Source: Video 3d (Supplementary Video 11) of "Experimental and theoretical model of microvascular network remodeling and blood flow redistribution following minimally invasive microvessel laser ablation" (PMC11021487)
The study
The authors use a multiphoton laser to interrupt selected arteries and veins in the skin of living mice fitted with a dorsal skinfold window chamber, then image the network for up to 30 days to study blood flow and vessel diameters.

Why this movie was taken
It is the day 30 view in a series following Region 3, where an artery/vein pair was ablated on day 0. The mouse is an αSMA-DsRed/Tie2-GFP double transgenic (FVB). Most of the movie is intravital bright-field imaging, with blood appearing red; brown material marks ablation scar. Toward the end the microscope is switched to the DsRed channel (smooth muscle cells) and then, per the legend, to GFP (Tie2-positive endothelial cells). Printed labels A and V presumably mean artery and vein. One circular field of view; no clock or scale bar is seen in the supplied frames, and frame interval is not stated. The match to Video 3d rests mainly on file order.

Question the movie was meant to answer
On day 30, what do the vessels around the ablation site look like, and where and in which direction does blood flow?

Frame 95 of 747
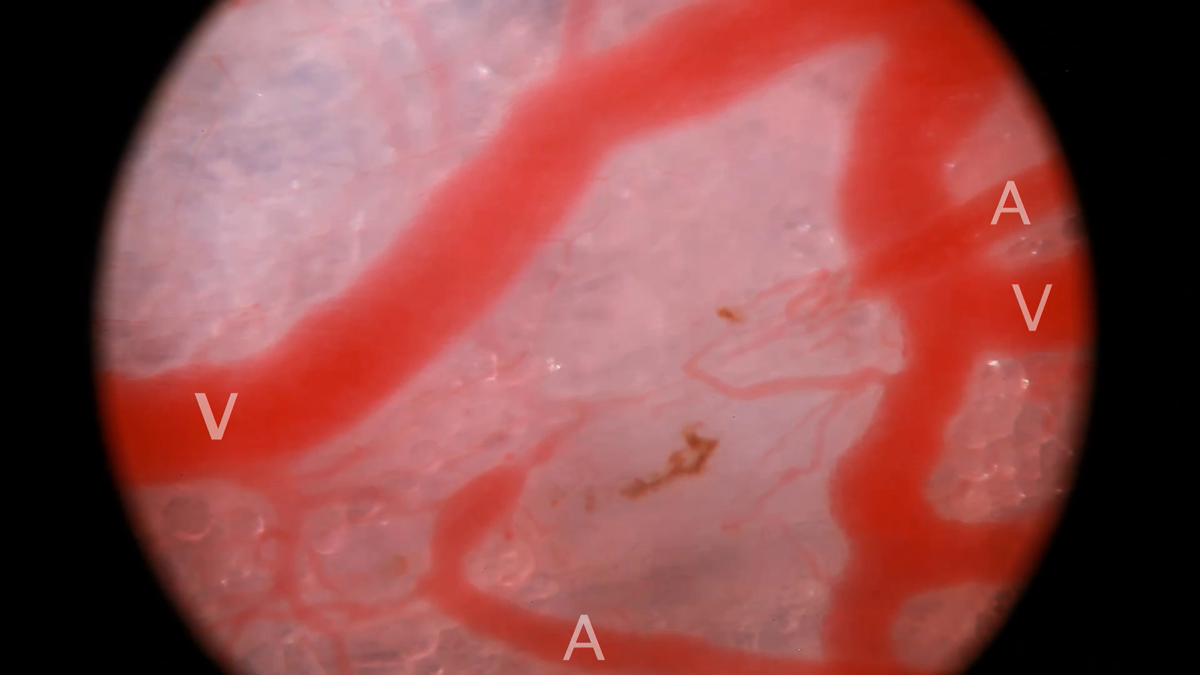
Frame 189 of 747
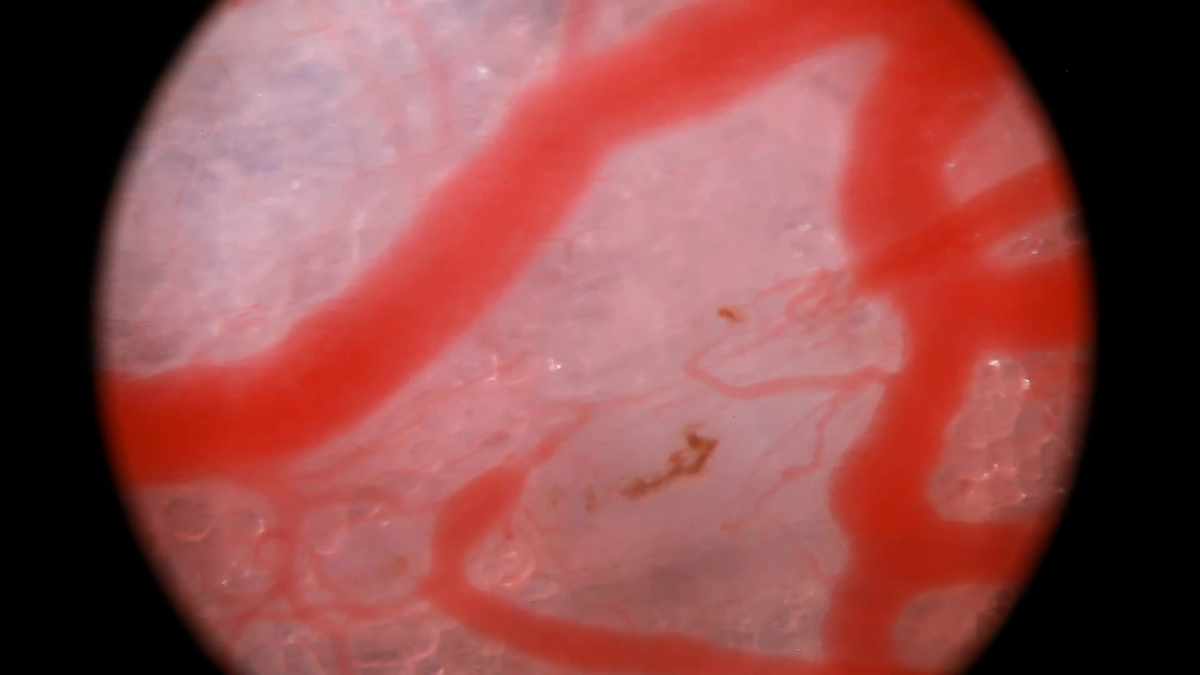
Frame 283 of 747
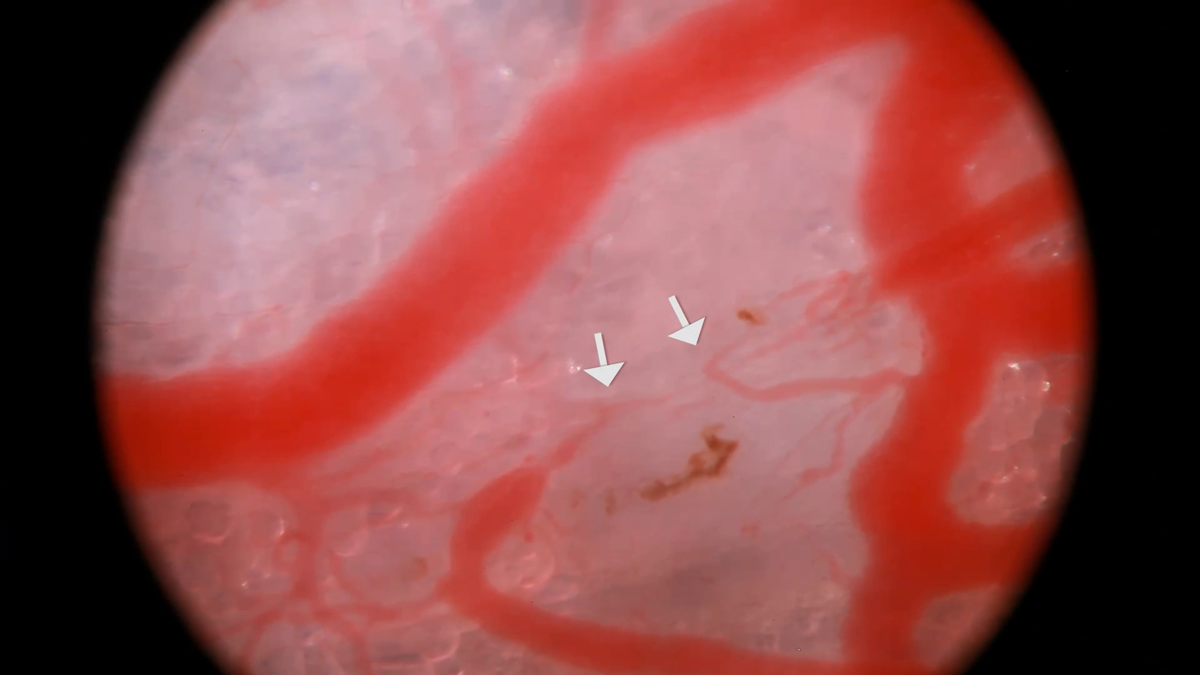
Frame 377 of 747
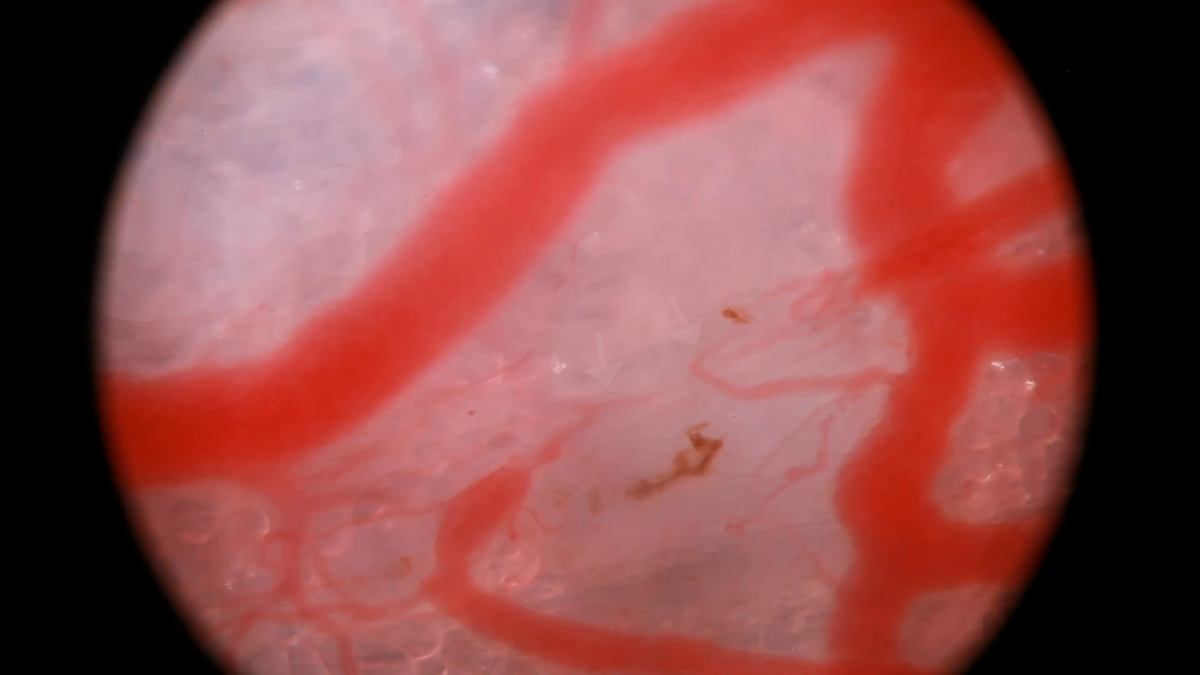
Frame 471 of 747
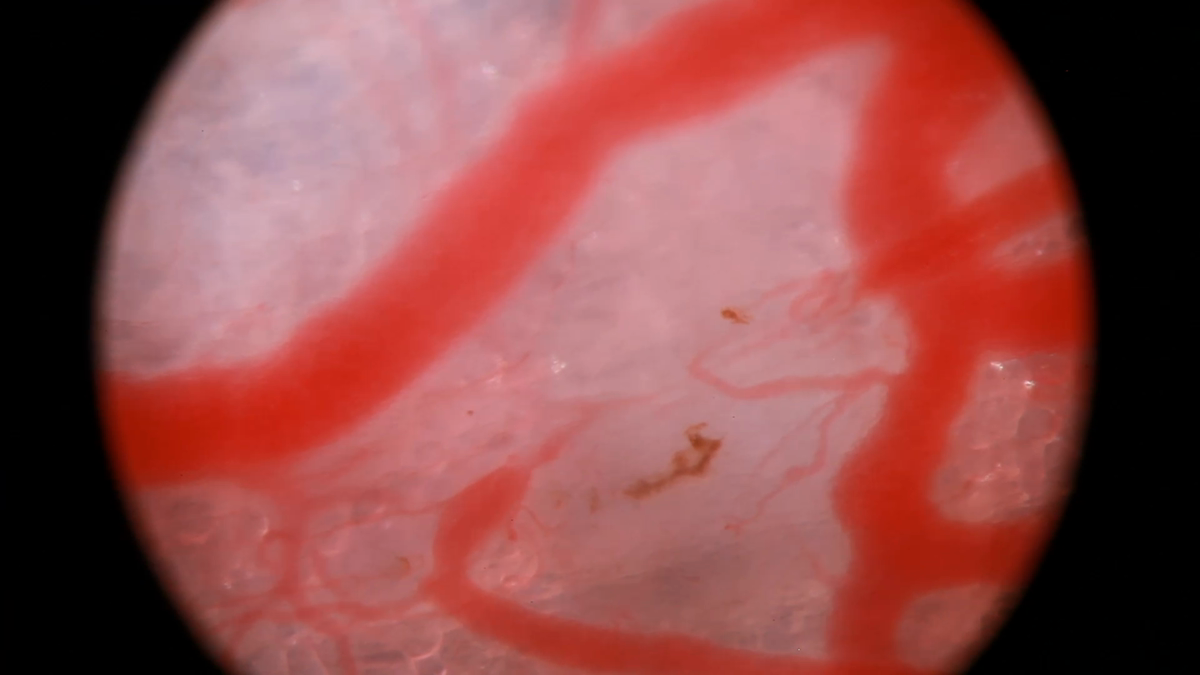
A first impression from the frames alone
Two arterial inflows oppose each other across the gap, implying a stagnation or converging zone. Red-cell patterns move from the tuft to the hairpin's bend and on toward the lower artery's extension, while the lower artery pushes blood toward the same gap. If these paths connect, somewhere the pressures balance and blood must leave sideways into the drainage. This would explain why a nearly complete link has not widened: from established knowledge, low net shear favours narrow or regressing vessels. Successful reconnection from both sides could therefore limit its own growth. That last step is a guess.

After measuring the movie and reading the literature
Two severed artery ends feed one healing gap
In one mouse, a month after a skin artery was cut by laser, blood moved into the scar from one artery stump and, in a thin vessel on the other side, the opposite way; that thin vessel kept a steady one-way flow throughout the recording, but whether the two paths join, and whether blood stalls further along, could not be tested.

What could not be tested comes first. I could not show that the two thin paths join, find flow in the hairpin's inner strands, measure the far extension, or see an exit vessel in use on day 30. Everything here is one region of one mouse, and no calls remain.

When an artery is cut and both stumps are refilled backwards by neighbours, blood can reach the wound from two sides. The first reader saw this and proposed a stalled zone that keeps the new link thin.

The opposing streams are partly real. The lower artery carries blood toward the gap in 14 of 14 overlapping windows, and the faint branch beyond the hairpin's bend flows the other way in 14 of 14, one of them weak. None of 80 avascular lines gave a signal as large as either. A line 7-8 px off the branch kept part of its signal, so its exact position is uncertain. The movement from tuft to bend was not confirmed. That null is weak, because the test also missed the upper artery and the large left vein.

No stall was seen, but none was excluded. The branch never reversed. The far extension, where a balance point would lie, gave no direction at all, and a smooth-muscle cord spans much of the gap.

On day 23 a thin line flowed leftward across part of the gap, a vessel farther left flowed outward, and the hairpin's lower limb emptied toward the large vein, each in 3 of 3 windows. The stub's arm moved slowly toward its tip, but its last part gave no consistent direction. The line's right part was also null, and a third vessel fed the same area. The outward vessel is therefore a candidate for the predicted sideways exit, not proof that stub blood uses it. Calling it a venule is inference.

Low shear as a brake on growth was not tested. In the branch alone, speed near the artery's at about a quarter of its width suggests shear is not low there; this rests on a single width estimate.

The authors report the two inflows in the legend of this movie, and opposing pressure with stagnation in Region 1. Their text says Region 3 was re-established through smaller vessels. Converging flow near zero is a known state of native brain collaterals, and two-way flow precedes pruning in young zebrafish. Little is left as new: steady branch direction on day 30 and an outward vessel on day 23. Fig. 1 and Supplementary Information 2 were not opened.

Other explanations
1. Separate capillary beds that lie side by side without joining. For: legends of 3c and 3d describe ends feeding capillaries, and 3c says these do not appear to connect the ends; on day 30 the thin paths look parallel; the stub's last part showed no flow on day 23. Against: the day 23 line looks continuous and the text says flow was re-established. About 22%.
2. True stagnation or pressure-balance point in a continuous link. For: opposed directions on either side; a nearly continuous smooth-muscle cord; no direction in the far extension on day 30 or in the stub's last part on day 23, as a stall would give. Against: the branch itself kept one direction in 14/14 windows. The same nulls also arise from poor detection. About 18%.
3. One-way flow from the upper into the lower artery. For: leftward branch flow. Against: the lower artery runs toward the gap in 14/14 windows. About 5%.
4. Artefact of drift, focus or compression. Lower artery and branch exceed 80/80 controls, but a path 7-8 px off the branch still carried part of its signal, so exact position is uncertain. Under 5% for these two; not excluded for movement read by eye in the strands.

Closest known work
Nearest: PMC11021487 (source, opened). Same two inflows in words for this movie, and opposing pressure with stagnation in Region 1. Left as new: direction measurements for the thin branch over one recording, and an outward vessel on day 23; no new mechanism.
PMC6695737 (passages opened): native brain collaterals have flow converging from both ends, near zero and to-and-fro in the middle, and persist with continuous muscle cover. Same principle; differs in tissue, and the branch measured here did not oscillate.
PMC3419171 (passages opened): low, variable or two-way flow precedes pruning in zebrafish brain; development, not repair.
PMC4401640 (passages opened): low-flow segments regress as endothelial cells move to higher-flow neighbours; general premise only.
PMC10775362 (seen in search 27, not opened): preprint of the source paper.

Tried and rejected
Hairpin, inner strands, far extension, upper artery, large left vein and left hook branches gave no usable direction on day 30. A first lower-artery window was spoiled by the printed label. A search for reversal of the faint branch in sliding windows found none. The day 23 hook width came out as 0 px and was discarded. A day 6 flow run and plots were refused because no calls remained. I withdraw my earlier wording that the day 23 stub stream and thin line were both shown to meet the exit: the stub's last part was null. I also lowered the main reading from 70% to 55%.

